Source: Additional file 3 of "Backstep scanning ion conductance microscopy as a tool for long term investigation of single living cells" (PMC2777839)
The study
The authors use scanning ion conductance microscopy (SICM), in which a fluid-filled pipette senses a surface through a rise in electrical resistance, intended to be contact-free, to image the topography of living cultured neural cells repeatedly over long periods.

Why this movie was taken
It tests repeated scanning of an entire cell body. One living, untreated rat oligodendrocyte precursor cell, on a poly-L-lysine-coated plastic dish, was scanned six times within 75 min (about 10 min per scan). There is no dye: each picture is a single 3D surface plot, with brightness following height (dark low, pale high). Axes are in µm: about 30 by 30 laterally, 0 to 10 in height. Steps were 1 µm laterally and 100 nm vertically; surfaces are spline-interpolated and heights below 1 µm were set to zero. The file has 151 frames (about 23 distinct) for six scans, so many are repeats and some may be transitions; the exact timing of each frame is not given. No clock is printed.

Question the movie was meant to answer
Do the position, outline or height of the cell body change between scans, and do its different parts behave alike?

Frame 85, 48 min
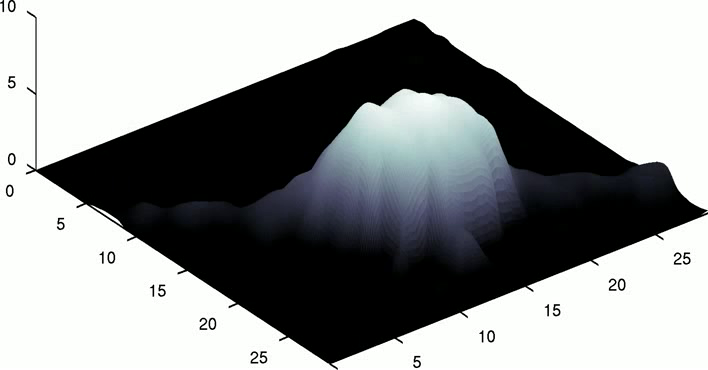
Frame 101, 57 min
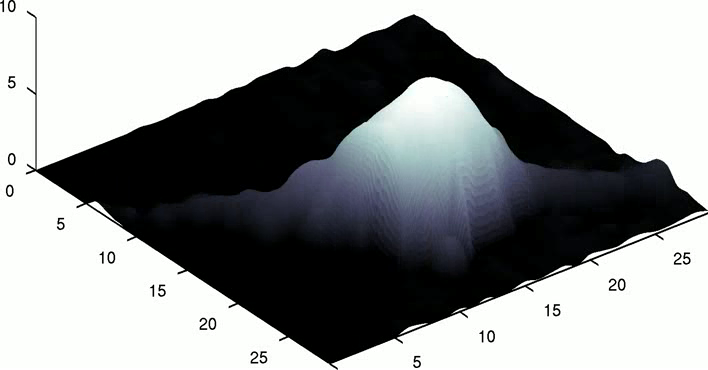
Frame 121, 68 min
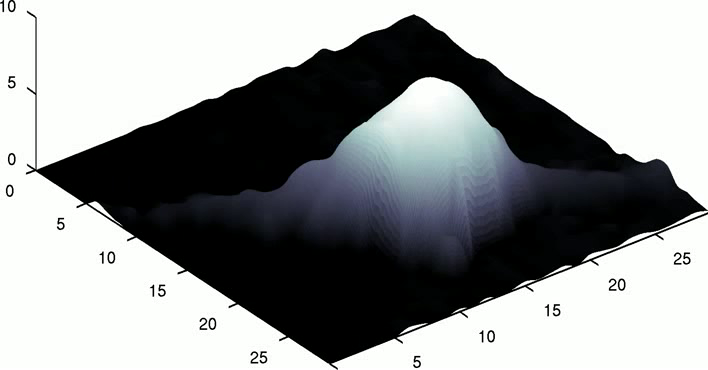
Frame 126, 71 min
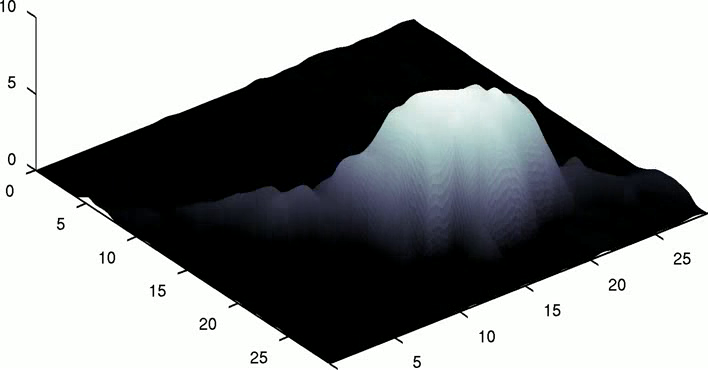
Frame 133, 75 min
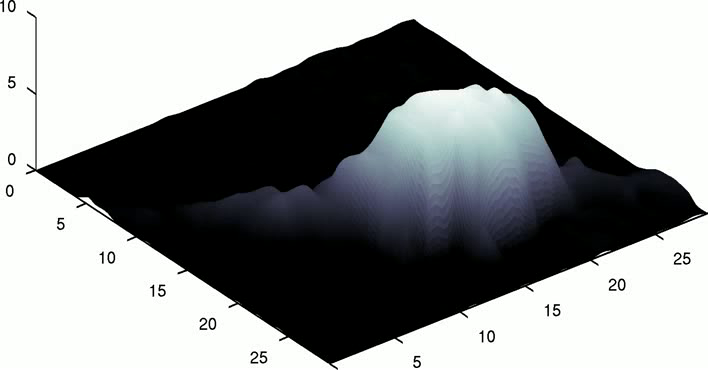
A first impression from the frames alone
After small, uneven steps the soma jumps about 2 µm as a unit. Frames: between the surfaces shown from 57 and 71 min, the leading flank and foot, the trailing flank and the trailing ledge all move about 2 µm the same way. This is roughly half the net flank displacement of the series, and the crest spreads at the same time. Established knowledge: oligodendrocyte precursor migration is saltatory. Inference: this may be one translocation event of the soma and probably the nucleus, caught in height data without a label. It is a single step, and stage drift along the ridge axis is not excluded.

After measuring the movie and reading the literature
Precursor cell body's last step, already reported
Between the last two of six height scans one crawling oligodendrocyte precursor's body moved roughly 2 µm forward while its top broadened, a step the authors had already plotted and described as part of stop-and-go migration.

An oligodendrocyte precursor crawls by alternating pauses and advances. Does the last pair of height scans catch one advance as a sudden 2 µm move of the whole cell body? The decisive tests are missing: fixed marks on the dish, a nuclear label, and scans in between. What follows concerns one cell and one of five intervals.

The movie holds six surfaces, each repeated for about 25 frames. On the skyline, between the fifth and sixth, the front flank advanced 2.3-3.1 µm, the rear flank 0.7-1.8 µm and the rear ledge about 2.2 µm, and the crest widened from about 3.9 to 5.9 µm. This was the largest of five mean steps on both flanks, about 54% of the front's total and 41% of the rear's. A height map rebuilt from the colours gave a best soma shift of 1.75 by 0.75 µm, with shape change left over. On 25 cuts through the viewer-facing side the medians were 1.7 µm at the front and 1.4 µm at the rear. Movement nearly as a unit is therefore compatible with those cuts but not with the skyline.

The contrast with small earlier steps is uncertain. The last step was the largest in only 15 of 25 cuts, and the front had already advanced a median 1.5 µm in the first interval before retreating 1.4 µm. That first step may, however, include a shift of the whole field, since both cell processes fit a shift like the soma's, in 3 of 3 windows. In the last step they did not: in 3 of 3 windows the soma's shift fitted worse than none, and the best fits were 0.5-0.75 µm in x. This argues against drift as the main cause, although a smaller shared shift is possible and living processes are not fixed marks.

In later work from the group, stationary mature cells showed 0.56 ± 1.18 µm between scans, and the stated error limit is one 1 µm pixel. A single step near 2 µm is only moderately above that.

The source paper already has the result. It plots the speeds of front, peak and rear for each interval, writes that between the last two scans all three parts moved rapidly with the outer ones dominating, and concludes that precursors migrate in a saltatory manner, with the peak presumably marking the nucleus. Its plot also shows a fast first interval. Later papers extend this to 33 precursors and frontal swelling, and to comparison with a nuclear stain.

Ordinary, already reported migration with shape change is the best reading. A discrete event and nuclear movement remain inference, and nothing substantive is left as new.

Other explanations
1) Frame or stage drift explains most of E->F: about 7%. Against: 3 of 3 process windows reject the soma's shift, and the crest broadened. For: all three best fits are in the forward direction (0.50-0.75, 0.25-1.00 µm), so up to about 0.5-1 µm of shared shift is possible; the processes are living parts, not fixed marks; the paper's explicit drift argument concerns the neurite of movie 1. Relevant against my own doubts: in A->B, 3 of 3 process windows fit the soma's shift better than none, with best fits of 1.25-1.5 µm in x, so that earlier fast step may include a field shift, which would make E->F stand out more. 2) Shape change and 1 µm sampling mimic translation: about 5% as the whole, though clearly contributing. Stationary mature oligodendrocytes in the group's later work show 0.56 ± 1.18 µm between scans; the stated maximum error is one pixel, or 6 µm/h. Against: agreement of front, rear and ledge. 3) Probe-induced movement: about 3%, cannot be tested.

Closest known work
Nearest: PMC2777839 (opened; the source): same cell, same step, same saltatory and nuclear reading. It calls the movement of the parts distinct but concerted rather than a unit jump. Nothing substantive is left as new. PMC3648797 (opened, passages): same group, 161 scan pairs from 33 precursors, mean 5.6 ± 5.1 µm/h, saltatory; frontal soma swelling before fast soma movement. PMC2912302 (opened, passages): same method; shape and volume of a migrating precursor soma, with the area above 90% height compared with a nuclear stain. Schmidt et al. 1997 (not opened; seen only as cited): video study of saltatory precursor migration. PMC11790904 (not opened; abstract opening only): scanning ion conductance microscopy in neuronal soma translocation.

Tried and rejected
Full top-view maps: valid only for the viewer-facing side; no volume claimed. First skyline trace had spikes at the white crest of scan E and was replaced. The broad front-process window in a check (fit 2.0, 0.75 µm in E->F, which would have favoured drift) was contaminated by the advancing soma; the distal window in a check gave 0.5, 0.25 µm. My first claim that the front moved about twice as far as the rear holds on the skyline only, not on the viewer-facing cuts. My first claim that A->B equals E->F is weakened, because A->B may include a field shift. The last cut in a check ran above the cell and failed. Process fits in the other intervals do not follow the soma consistently, so they are weak drift marks.

